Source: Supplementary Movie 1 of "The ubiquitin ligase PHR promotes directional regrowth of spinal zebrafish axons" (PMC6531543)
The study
The authors use a laser on a spinning disc confocal microscope to cut the Mauthner axon, a large-caliber axon running along the ventral spinal cord, in live, anaesthetised larval zebrafish. They then image what the axon does and test which genes affect its response to injury.

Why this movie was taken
It is part of the basic description of the laser transection assay. It shows a single axon at the transection site (the ninth body segment in this assay) during the first 135 min after the cut. Green is most likely membrane-bound citrine expressed in the Mauthner neuron through Gal4-UAS, so it outlines the axon membrane; the movie caption does not name the marker. Genotype and age are not stated for this movie; probably a non-mutant larva about 5 days old. Single panel, 136 frames, clock printed in minutes (0 to 135), so about 1 min per frame. Which side of the image is proximal (toward the cell body) is not stated. Scale bar 30 µm.

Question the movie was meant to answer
What happens to the axon at and on either side of the cut site in the first two hours or so after transection?

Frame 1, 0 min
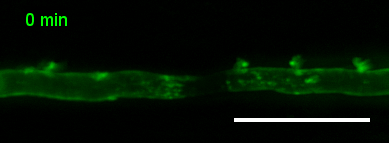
The Mauthner cell is a giant hindbrain neuron that triggers the fast escape turn. Its axon carries single spikes down the ventral spinal cord and excites motor neurons and interneurons through short side branches. The wide calibre, about 5 to 6 µm here, and in older larvae the myelin (unlabelled in this movie), make conduction fast. The membrane marker, probably citrine, outlines the axon surface as two smooth edges around a dimmer interior, and the stubby, bright-tipped collaterals project from one side, where they probably make synapses.

The laser has just cut this cable. The label drops out over roughly 10 µm, leaving two facing stumps of nearly normal calibre. A faint outline persists across the gap, so some membrane may still bridge it, or part of the loss may be bleaching. Bright puncta crowd the axon interior within about 10 to 20 µm of the cut on both sides; they are probably vesiculated or internalised membrane, perhaps the start of sealing driven by calcium entry, though calcium is not imaged. Farther away, the shaft and collaterals look intact.

The experiment now asks how each stump handles this: whether it seals, retracts or swells, and whether the piece severed from the cell body behaves differently from the piece still attached.

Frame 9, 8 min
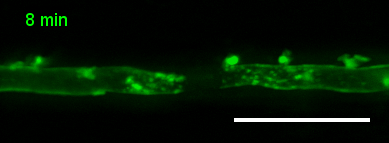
Both stumps are still in early injury response, accumulating internal membrane at their cut ends without pulling back much. The faint outline across the gap has faded, so continuous membrane no longer visibly links them. Yet measured against their own collaterals, the ends have shifted by only about 1 µm, leaving a gap near 8 µm. Elastic recoil is evidently small, perhaps because the sheath and surrounding tissue hold the axon.

Puncta steadily multiply and brighten, merging into coarse clumps in one stump while staying finer and more spread out in the other. Calcium-driven endocytosis or vesiculation would produce this and supply membrane for a plug, but no clear membrane cap closes either end yet.

In the finer-grained stump, the two collaterals nearest the cut round up into bright bulbs, the closest one most, while the third stays irregular. The coarse-grained stump also responds: a collateral about 30 µm from its cut end starts to compact, and a membrane patch on its shaft, about 20 µm from the cut, doubles in area. That patch was present at the cut and may be another collateral seen face-on. The shaft farther back keeps its brightness, so these gains are local. Injury spreading from the cut on both sides, probably through calcium or ion and water entry, would fit.

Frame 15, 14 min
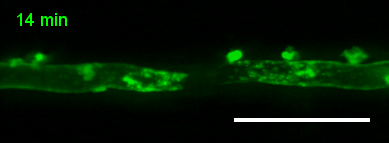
The two stumps are now reorganising differently, still without visible retraction or a clear membrane cap. In the coarse-grained stump, puncta merge into a nearly continuous membrane network around a darker pocket, and the end tapers slightly. Vesicle fusion could build a plug this way, or the pocket may be a forming vacuole; the marker cannot show whether the end has sealed.

In the finer-grained stump, the last few micrometres gradually lose label, leaving only faint edges and a few puncta beneath the nearest collateral, while small vesicles pack more densely behind. The terminal membrane is probably breaking down or being internalised, perhaps with the working end shifting inward, although a slight focus change could add to the dimming.

On this stump, the third collateral now compacts from a branched shape into a blunter mass. The response is not one-sided: on the coarse-grained stump the distant collateral has rounded into a compact, bright bulb, and the shaft patch that may be a face-on collateral has grown nearly threefold since the cut. Collaterals on both sides therefore react within minutes, even 30 µm from the injury.

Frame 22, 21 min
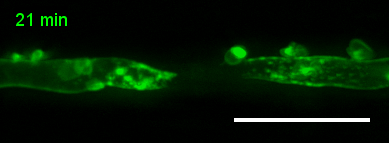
The severed axon is now swelling locally while both cut ends narrow. On the finer-grained stump, thin-walled blebs balloon from all three collaterals within a few minutes: the third and middle ones show pale lobes by about 16 min, the one nearest the cut only at about 18 min. Dense bulbs remain beside pale, hollow lobes, suggesting that membrane has lifted off its cytoskeleton as ions and water entered. This order fits poorly with a simple wave of injury spreading from the cut.

The coarse-grained stump swells in step. Its shaft patch grows a pale lobe beside a denser mass from about 17 min, and the collateral behind it hollows into a ring by about 19 min. The shared timing and bulb-and-lobe form suggest the patch is a collateral swelling toward the viewer, although vacuoles remain possible.

That stump's forked end draws into a single point as the lower prong withdraws, perhaps an attempt to close. The other stump's tip fades and tapers, stranding its nearest collateral at the gap's edge while puncta spread deeper. The visible gap reaches about 14 to 15 µm, through modest withdrawal plus terminal membrane loss. Sealing remains unproven.

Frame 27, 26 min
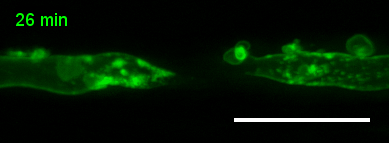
Stored membrane is now unfolding into swollen lobes while both cut ends hold position. On the coarse-grained stump, the dense part of the shaft patch shrinks to a bright spot on the wall by about 23 min as its pale lobe spreads to roughly 7 by 6 µm, then contracts slightly. Dense membrane feeding a face-on collateral bleb would look like this, although a fusing vacuole could too. A second, smaller lobe opens over the clump on the facing wall. Clumps there join into a dense mass by about 24 min and the wall bows outward, suggesting local swelling and continued vesicle fusion, perhaps supplying a plug.

On the finer-grained stump, the collaterals diverge. The nearest gains a second pale lobe as its dense bulb shrinks to a ringed core, so stored membrane may be feeding the blebs. The middle one loses its clear hollow lobe and becomes a ragged cluster, through collapse or retraction. The third rounds into a larger, thin-walled balloon. A pale compartment also opens beside the brightest clump inside the shaft.

The distant collateral on the coarse-grained stump loses its crisp ring, but background haze drops abruptly at 24 min, so an imaging change may contribute. The gap is near 15 to 16 µm; sealing remains unproven.

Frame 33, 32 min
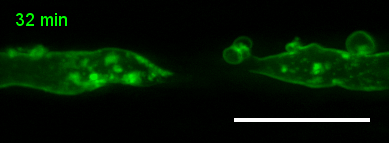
The stumps are now repackaging their internal membrane, while the cut ends barely move and the gap stays near 16 to 17 µm. In the coarse-grained stump, the dense mass breaks up: from about 29 min a compact, bright globule stands out from it, while the remainder spreads away from the cut. The pale lobe loses its outline as puncta appear around it, through collapse, fragmentation or a shift out of focus. This weakens my earlier idea that the mass was building into a plug; sorting into degradative or multivesicular bodies is another possibility.

The finer-grained stump begins to lose small puncta from its last 10 µm or so, leaving a few larger clumps, while many puncta persist deeper in the shaft. Its pale compartment also fades. Fusion, breakdown or return to the surface could explain this, with some contribution from focus. Its wall bulges beside the middle collateral from about 28 min, suggesting continued swelling. The nearest collateral's dense core opens into a cluster of ring-edged lobes, consistent with stored membrane feeding blebs. Its tip edges converge more clearly, but sealing remains unproven.

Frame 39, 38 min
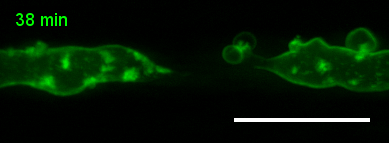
The coarse-grained stump is still swelling and redistributing its internal membrane, with no sign of packing it into the cut end. The bright globule links to a fainter neighbouring clump, and the pair leaves the lower wall after about 36 min. Overall it travels roughly 7 µm, mostly away from the cut, while a second clump drifts about 6 µm the same way. This slow, shared, late-accelerating movement suggests fluid flow or swelling more than independent motor transport. A darker pocket opens between the clumps as the nearby wall bulges further. Local fluid entry could explain both, but no complete membrane rim identifies a vacuole. The membrane clump nearer the cut stays put, so some material could still serve sealing.

The finer-grained stump clears its end: small puncta in the last 10 µm or so roughly halve, leaving a few clumps, while deeper puncta remain. It also draws its terminal few micrometres into a narrow neck, while the nearest collateral's blebs stay in place. Probably its contents are withdrawing or fusing as the end constricts. The gap widens only slightly, to about 18 µm; sealing remains unproven.

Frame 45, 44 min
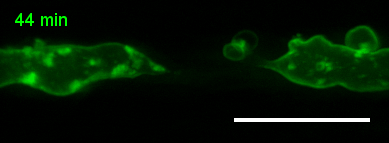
The coarse-grained stump keeps moving internal membrane away from the cut, but not as one body. One clump peels off a larger mass and slides about 8 µm along the wall, while a remnant of that mass stays put. Three other clumps drift only 3 to 4 µm, and the bulge and collaterals hold position. Such unequal speeds weaken my explanation of shared fluid flow; slow, tethered or cytoskeleton-guided transport may contribute. The membrane nearer the cut, stationary before, also begins shifting inward after about 42 min, so less of it is now available for a plug.

In the finer-grained stump, two internal clumps open into ring-edged bodies, probably vacuoles or swollen endosomes. The strand toward the nearest collateral thins almost to background by 44 min, leaving a single pointed tip. A trace of label still reaches that collateral, so it is probably stranded on a thinning tether and not yet cut off. One of its blebs flattens, perhaps deflating, while the third collateral's balloon enlarges slightly. The gap is about 20 µm; sealing remains unproven.

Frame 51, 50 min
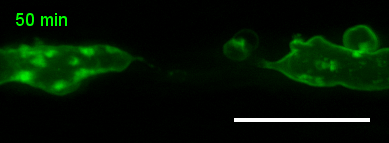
The coarse-grained stump now breaks from its near-stationary phase and retracts. Its end withdraws about 8 µm, fastest between about 46 and 48 min, while its nearest visible collaterals stay put. Internal clumps travel with it in a graded way, about 8 to 9 µm near the tip but only 1 to 4 µm farther back, and the bulging wall shifts inward too. The terminal segment is therefore shortening into itself, probably through cytoskeletal contraction or loss of anchorage; in cultured neurons, adhesion patches hold a cut axon and then release it in bursts [PMC7815929]. Some clump drift I attributed to independent transport was probably early shortening.

As the tapered tip collapses, it becomes a blunt dome with a smooth membrane edge by 48 to 49 min, the best sign of sealing so far, although the marker cannot test leakiness. By 50 min the dome sharpens again where a thin trailing strand emerges, and a partial arc appears inside it. Faint puncta remain in the gap, probably shed or tethered membrane.

The finer-grained stump's neck barely moves, so the gap's growth to about 28 µm is almost entirely one-sided. Yet a faint arc also forms behind that neck by about 49 to 50 min, so both ends may be starting new internal boundaries together.

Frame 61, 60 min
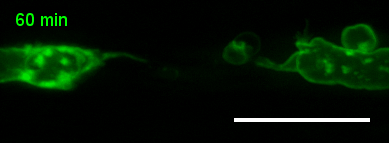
Both stumps now complete a membrane boundary inside their old outline, leaving the former tips outside. In the finer-grained stump, the faint arc behind the neck becomes a clear curved line across the axon by 54 min and a smooth, bright dome by 57 to 58 min. The neck persists beyond it as a narrow, probably emptied sleeve of axon membrane. Resealing or detachment of the core from its outer membrane could produce this, although a large vacuole's wall might look similar.

The coarse-grained stump shortens by roughly another 6 µm, its clumps again moving less with distance from the tip, and trails a strand about 10 µm long. Its partial arc is plain by 51 to 52 min and crosses the interior by 54 to 55 min, then thickens into nested arcs as the compartment beyond it collapses. The dome I favoured at 48 to 49 min was therefore not the final end. Sealing looks likelier in both stumps, but leakiness is untested.

From about 52 min the middle collateral puts out short spikes, and between 56 and 60 min one filament lengthens to about 5 µm. Steady elongation of nearly 1 µm/min looks like active protrusion, perhaps filopodial, although actin is not imaged.

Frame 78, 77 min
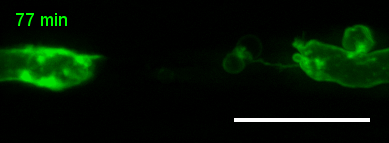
Both stumps are now mainly consolidating their ends, with retraction nearly stopped. In the coarse-grained stump, the nested arcs stack together by 63 min and merge into a blunt dome by 66 min, making sealing more likely, though leakiness is untested. The dome holds position, but from about 75 min a brighter inner boundary starts to part from a dimmer outer face beside the trailing strand's base, so this end may be splitting again. The strand shortens slowly, then loses its faint outer part between 71 and 74 min. Membrane thickens at the strand's base, so some was probably reeled in and the rest broke off or faded.

In the finer-grained stump, the emptied sleeve collapses into a thread by about 66 min and still reaches the nearest collateral's blebs. Puncta gather behind the end as small blebs replace its smooth dome, suggesting continued membrane remodelling or an unstable cortex.

The third collateral's balloon crumples from about 74 min, probably losing fluid. The middle collateral's filament is joined by several neighbours around 63 min, and all shrink to short stubs by 77 min, favouring dynamic protrusions over a passive retraction fibre. They do not develop into a growth cone.

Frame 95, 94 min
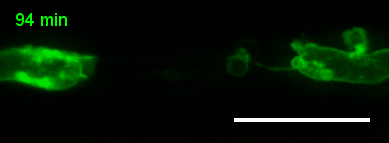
The coarse-grained stump is partitioning its end again, with little further retraction of the outer outline. The new septum, first visible beside the trailing strand's base, extends down the tip by about 83 min and sharpens by 88 min. It then pulls nearly straight, with a pointed tether at the opposite corner. It settles about 3 µm behind the old edge, leaving a dim, probably emptied sleeve. The dome I favoured from 66 min was therefore not the final boundary. Repeated membrane closure or stepwise detachment of a shrinking core could explain this; sealing remains untested.

In the finer-grained stump, a tip bleb enlarges into a clear ring, while puncta behind it gather into ring-edged bodies, brightest along the lower wall, probably fused endosomes or vacuoles. The thread to the nearest collateral straightens and that collateral shifts about 1 µm toward the stump, suggesting tension along an attached tether. Meanwhile the third collateral's balloon shrinks and the shaft's bulge flattens, consistent with easing swelling.

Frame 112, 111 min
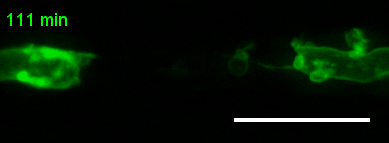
The coarse-grained stump sheds its emptied sleeve and settles onto the septum behind it. The sleeve keeps its outline until 101 min, then collapses within a minute into a small lobe hanging from the trailing strand. The septum, nearly straight at 94 min, now bows outward and stays within about 1 µm as its lower tether shortens to a stub. Outward bowing suggests a continuous membrane holding slight internal pressure, so sealing is likelier, though leakiness is untested. Membrane thickens behind this face around a darker pocket, perhaps reinforcing it or forming another vacuole.

In the finer-grained stump, the ring-edged bodies along the lower wall coalesce by about 105 min into one oval compartment that pushes the wall outward, probably by vacuole fusion. The tip bleb shrinks and gains a thicker rim. The thread no longer visibly reaches the nearest collateral by 111 min; it probably broke, although that collateral's blebs are also fading, partly perhaps through bleaching. The third collateral's balloon crumples further into a ragged cluster as it keeps deflating.

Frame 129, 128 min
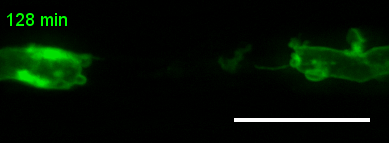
The cut ends now hold still while the stranded collateral between them collapses. Its bleb keeps its ring until about 120 min, sags by 122 min and is a ragged strand by 128 min. Losing its shape this fast points to fluid loss, mechanical collapse or rupture, so bleaching alone cannot explain its earlier fading; its label stays continuous, so it has not visibly fragmented. The facing thread keeps its length and does not recoil, so it is probably slack or anchored.

The coarse-grained stump stays in place, but its tether stub rounds into a hollow bleb about 2 µm wide by about 120 min. The bleb persists, suggesting weak cortex under slight internal pressure behind a continuous membrane; leakiness remains untested.

In the finer-grained stump, the tip bleb folds into a bright crescent beside a smaller ring, while the oval compartment persists and nearby puncta thin out, perhaps by fusing with it. The third collateral smooths back into a hollow lobe on a stalk, so its membrane can refill or unfold after deflating.

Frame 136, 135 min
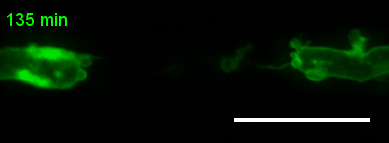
Both stumps end the movie nearly stationary but still remodelling membrane, with about 45 µm between their faces. In the coarse-grained stump, the hollow bleb slides about 1 µm along the face and, from about 132 min, sits down on a broader base. Its inner wall is still visible, so it may be starting to merge with the end or may simply be resting against it. The face beneath it smooths, but leakiness remains untested.

In the finer-grained stump, the folded tip bleb resolves into two adjoining rings and the oval compartment persists. The stranded collateral reforms a hollow loop by 131 to 135 min, so its earlier shape loss was probably collapse and refolding, not disintegration.

Overall, after the cut both sides swelled locally and repeatedly rebuilt their ends, which finish about 22 and 14 µm behind the original cut edges. Neither visible shaft fragments, and no regrowth cone appears. Their differences cannot identify the severed side. Its degeneration would be expected later: in other larvae the cut-off Mauthner segment degenerates within about a day of injury [PMC7293241].

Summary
The Mauthner axon carries escape commands down the spinal cord. Cutting it opens both stumps to the surrounding fluid, so each must rebuild a membrane barrier. At 0 min the label gap was about 9 µm, and internal puncta crowded both ends. Collaterals compacted on both stumps by 14 min; from about 16 to 21 min they ballooned on the finer-grained stump, and probably on the other too, as both tips tapered, suggesting ion and water entry. From 26 to 44 min, internal membrane clumped, dispersed and shifted away from the cut while the ends moved little. The coarse-grained stump then shortened by about 8 µm from 44 to 50 min, and about 6 µm more by 60 min. New internal arcs appeared in both stumps at about 50 min. The finer-grained one became a dome behind the neck by 54 to 58 min, abandoning the terminal piece; the coarse-grained one spanned the axon by 55 min. The coarse-grained stump began another septum at about 75 min and shed the emptied sleeve at 102 min. From about 111 min both ends were nearly stationary but still remodelling. Calcium entry, vesicle fusion and sealing are inferred, because only membrane was imaged; in transected invertebrate giant axons, dye exclusion and electrical recording were needed to show a seal [PMC10050709].

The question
The movie answers the question partly. The axon separates at the cut, and both sides lose or withdraw their ends, widening the gap from about 9 µm (0 min) to 20 µm (44 min) and 45 µm (135 min). Their faces end about 22 µm (coarse-grained) and 14 µm (finer-grained) behind the original edges. Internal membrane accumulates (by 8 min), collaterals and shafts swell (16 to 44 min), and new boundaries form (50 to 58 min, and again by 83 min). Neither visible shaft fragments and no regrowth cone appears by 135 min, although short-lived filaments sprout from one collateral (52 to 77 min). Sealing, the severed side's identity, later fate and typicality remain unresolved in this single axon.

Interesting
1. The finer-grained stump ends at its middle collateral, and the coarse-grained stump within about 2 µm of the patch that was probably a face-on collateral. Branch points may anchor the cortex and set where closure occurs. The first position is clear; the second depends on an uncertain identification, and the cause is a guess from one axon. Cutting at varied distances from collaterals, with actin and myelin reporters, would test it.

2. The coarse-grained stump waits about 45 min, then shortens abruptly, its contents moving less with distance from the tip. Delayed contraction or loss of anchorage could explain this; in cultured neurons, adhesions hold cut axons and release them in bursts [PMC7815929]. I am confident of the timing, less so of the mechanism. Calcium, adhesion and microtubule imaging, with myosin or calpain inhibition, could separate these.

3. Collateral balloons begin within minutes of each other, and on one stump the collateral nearest the cut is last; they then deflate, and one refills. This argues against a simple wave from the cut. Synaptic branches may buffer volume or be weak points in the cortex. I am confident of the shape changes and order, moderately of fluid entry. Cytosolic volume and calcium reporters, altered osmolarity and known proximal-distal orientation would test it.

